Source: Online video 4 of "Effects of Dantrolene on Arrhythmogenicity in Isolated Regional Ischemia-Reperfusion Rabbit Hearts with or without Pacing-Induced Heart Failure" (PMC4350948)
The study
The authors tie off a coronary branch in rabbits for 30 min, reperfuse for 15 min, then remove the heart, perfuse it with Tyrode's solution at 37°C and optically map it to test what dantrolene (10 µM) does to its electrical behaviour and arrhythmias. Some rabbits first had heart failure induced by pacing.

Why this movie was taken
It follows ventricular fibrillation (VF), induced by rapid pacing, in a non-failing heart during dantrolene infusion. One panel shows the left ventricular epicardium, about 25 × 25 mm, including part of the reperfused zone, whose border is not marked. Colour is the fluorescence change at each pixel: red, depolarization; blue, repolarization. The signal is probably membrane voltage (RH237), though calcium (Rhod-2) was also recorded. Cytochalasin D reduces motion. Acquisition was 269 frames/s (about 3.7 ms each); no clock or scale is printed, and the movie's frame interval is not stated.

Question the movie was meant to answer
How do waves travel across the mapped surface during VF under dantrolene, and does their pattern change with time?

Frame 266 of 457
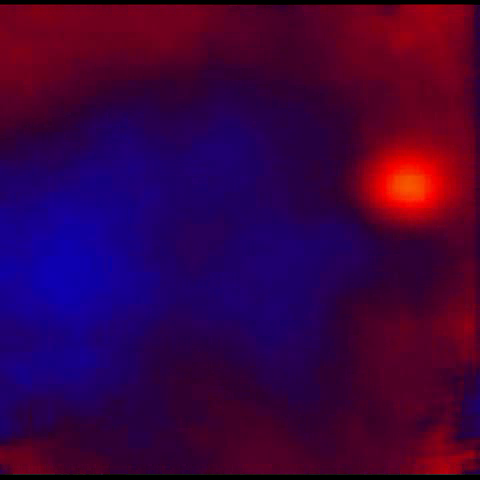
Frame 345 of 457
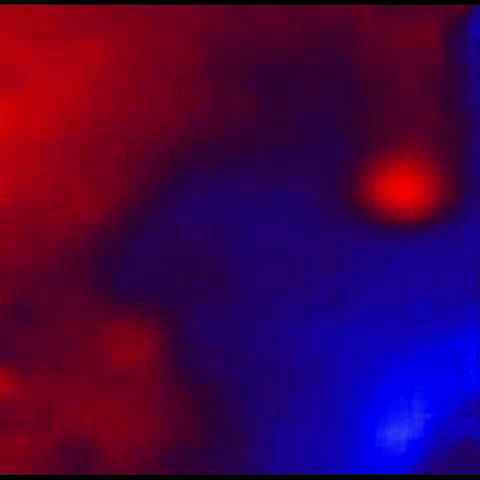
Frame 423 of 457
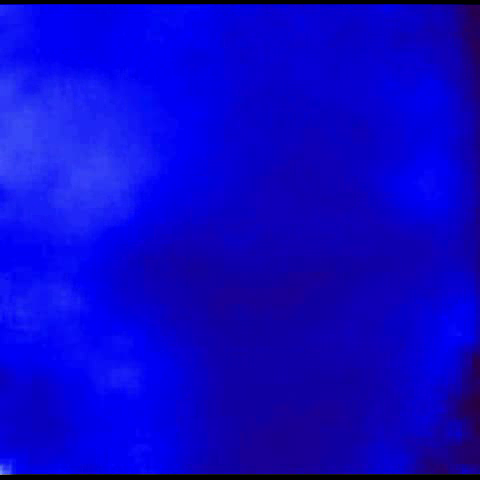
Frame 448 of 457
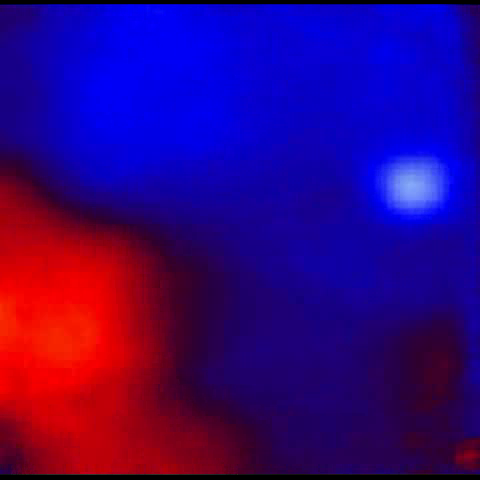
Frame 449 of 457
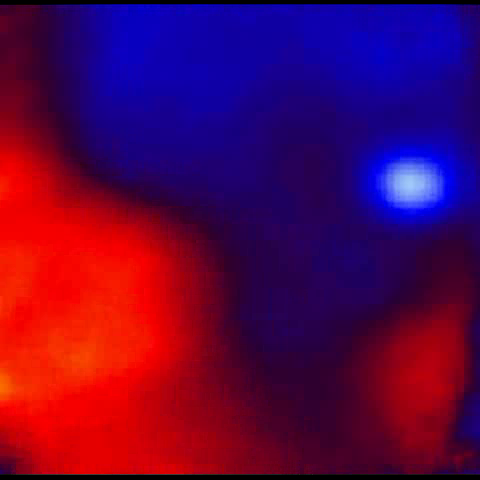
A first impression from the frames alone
Activation intervals at one border lengthen over the last cycles before VF stops. Seen in the kymograph: firing at this border comes about every 25-29 frames at first, about 31-33 in the middle, then about 38 and finally about 45-48, with deeper recovery between activations, before the long pause. The notes give a median across the field that rises, falls and rises again, so the steady trend may be local to this border. Established: longer refractoriness, a larger circuit or a slowing source can all lengthen the cycle. Inference: slowing over several cycles may be a sign that termination is coming, not a sudden loss of the wave.

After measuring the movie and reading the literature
Fibrillation slows over its last few waves
In the one recorded rabbit heart whose fibrillation stopped on film, the time between electrical waves on the left of the view grew from about 0.11 to 0.17 s over the last three intervals; the final increase there came with a wave that started on the far side and took longer to arrive.

The first reader saw activation at the left edge slow over the last cycles before fibrillation stopped, and wondered whether that foretells termination. The slowing is there, but in one episode, and the forecast cannot be tested: none of the other three movies shows fibrillation stopping.

With repeated frames removed, mid-left intervals are 120, 112, 116, 144 and 168 ms. The last interval is the longest of the five in all 560 left pixels, and 528 of them rise over the last three intervals, but only 1 rises over all five. This is a dip followed by a late rise, not a steady trend. Nor is it confined to a border: 1751 of 2650 pixels across the field rise over the last three intervals. Against that, only 1557 of 2993 end longer than the first of the five, and low in the reperfused zone the last interval shortens from 144 to 108 ms.

Activation maps show why regions differ. The left edge was among the first places reached in two of the last six waves; the upper left was last only in the final one. Wave origins shift from upper left to the lower field. In the final step the left lengthens in all three regions measured while new waves enter the field no later than before (156, then 144 ms). That last increase is extra travel. Over longer spans the shares of later entry and longer travel depend on the baseline, from almost all travel to all entry, so I give no single split.

Recovery deepens between waves. With a fixed threshold most of the lengthening is recovery gap; with a half-amplitude threshold longer beats account for nearly half. Action potential lengthening, which the authors favour as the drug's action, is therefore not excluded. A single source running down fits poorly, because origins move and entry intervals are not monotonic. That broad waves swept recovered tissue and left nothing to re-enter is inference.

Specificity is weak: large three-interval rises are 15-17% of triplets late in this movie, 11-14% early, and 2-7% in the others.

The paper plots the spreading peaks in Fig 6b and describes the final waves, but does not measure the lengthening. The nearest study maps 79 goat atrial terminations and finds 1.26- to 1.43-fold lengthening over the final organised cycles. What is left is a ventricular example, with the caution that single-site slowing can partly reflect a moving wave origin.

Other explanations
1. Progressive slowing of one source as a forewarning (about 10%). For: 66% of field pixels rise over the last three intervals. Against: origins differ from wave to wave and entry intervals are not monotonic (84, 156, 144 ms).
2. Longer action potentials or refractoriness (about 15% as main cause). For: half-amplitude duration lengthens by a median 24 ms on the left, and the paper finds dantrolene prolongs APD and ERP and credits this in Fig 6. Against: the gap grows at least as much; longer beats may simply follow longer gaps (restitution). ERP was not measured during VF.
3. Wave-direction change alone (about 12%). For: the last step on the left is all travel, the IR zone shortens, and against the first interval the rise is nearly all travel (+4 entry, +44 travel). Against: from the second and third intervals, entry grows by 32-60 ms.
4. Artefact of repeated frames, colour scale or detection (about 3%). Repeats are even; the rise is visible by eye and in the published trace.

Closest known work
NEAREST: PMC11291310 (opened), goat atrial fibrillation, 79 terminations in 33 goats. Final organised activity precedes all terminations, and cycle length grows 1.26-fold (left atrium) to 1.43-fold (right) over about 20 cycles, with faster conduction. Same: lengthening in the last cycles with organised waves. Differs: atria, contact electrodes, many episodes.
PMC11802512 (opened): review; cycle length and excitable gap lengthen before drug termination of AF, and cycle lengthening alone does not separate mechanisms.
PMC7538856 (opened): 252 human VF episodes, 50 self-terminating; these end slower and more regular than shocked episodes, with a stable trend.
PMC4350948 (source): plots it in Fig 6b without measuring it.
LEFT AS NEW: per-pixel measurement in one ventricular episode, showing that the last left-side increase reflects where the wave started.

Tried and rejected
- Repeated-frame artefact: present, even, removed.
- Trend confined to the border: rejected (66% of field pixels rise over the last three intervals), though it fades to about zero at the right.
- Steady trend over the last five intervals: rejected (1 of 560 left pixels).
- Unchanged beat duration: my own earlier claim, dropped after the half-amplitude test.
- A fixed 32/24 ms entry/travel split: dropped; it changes with the baseline.
- Specificity to termination: not shown (2-7% of triplets in movies that never stop, 11-14% early in this one).
- Bright spot at right: masked from isochrones, not interpreted.

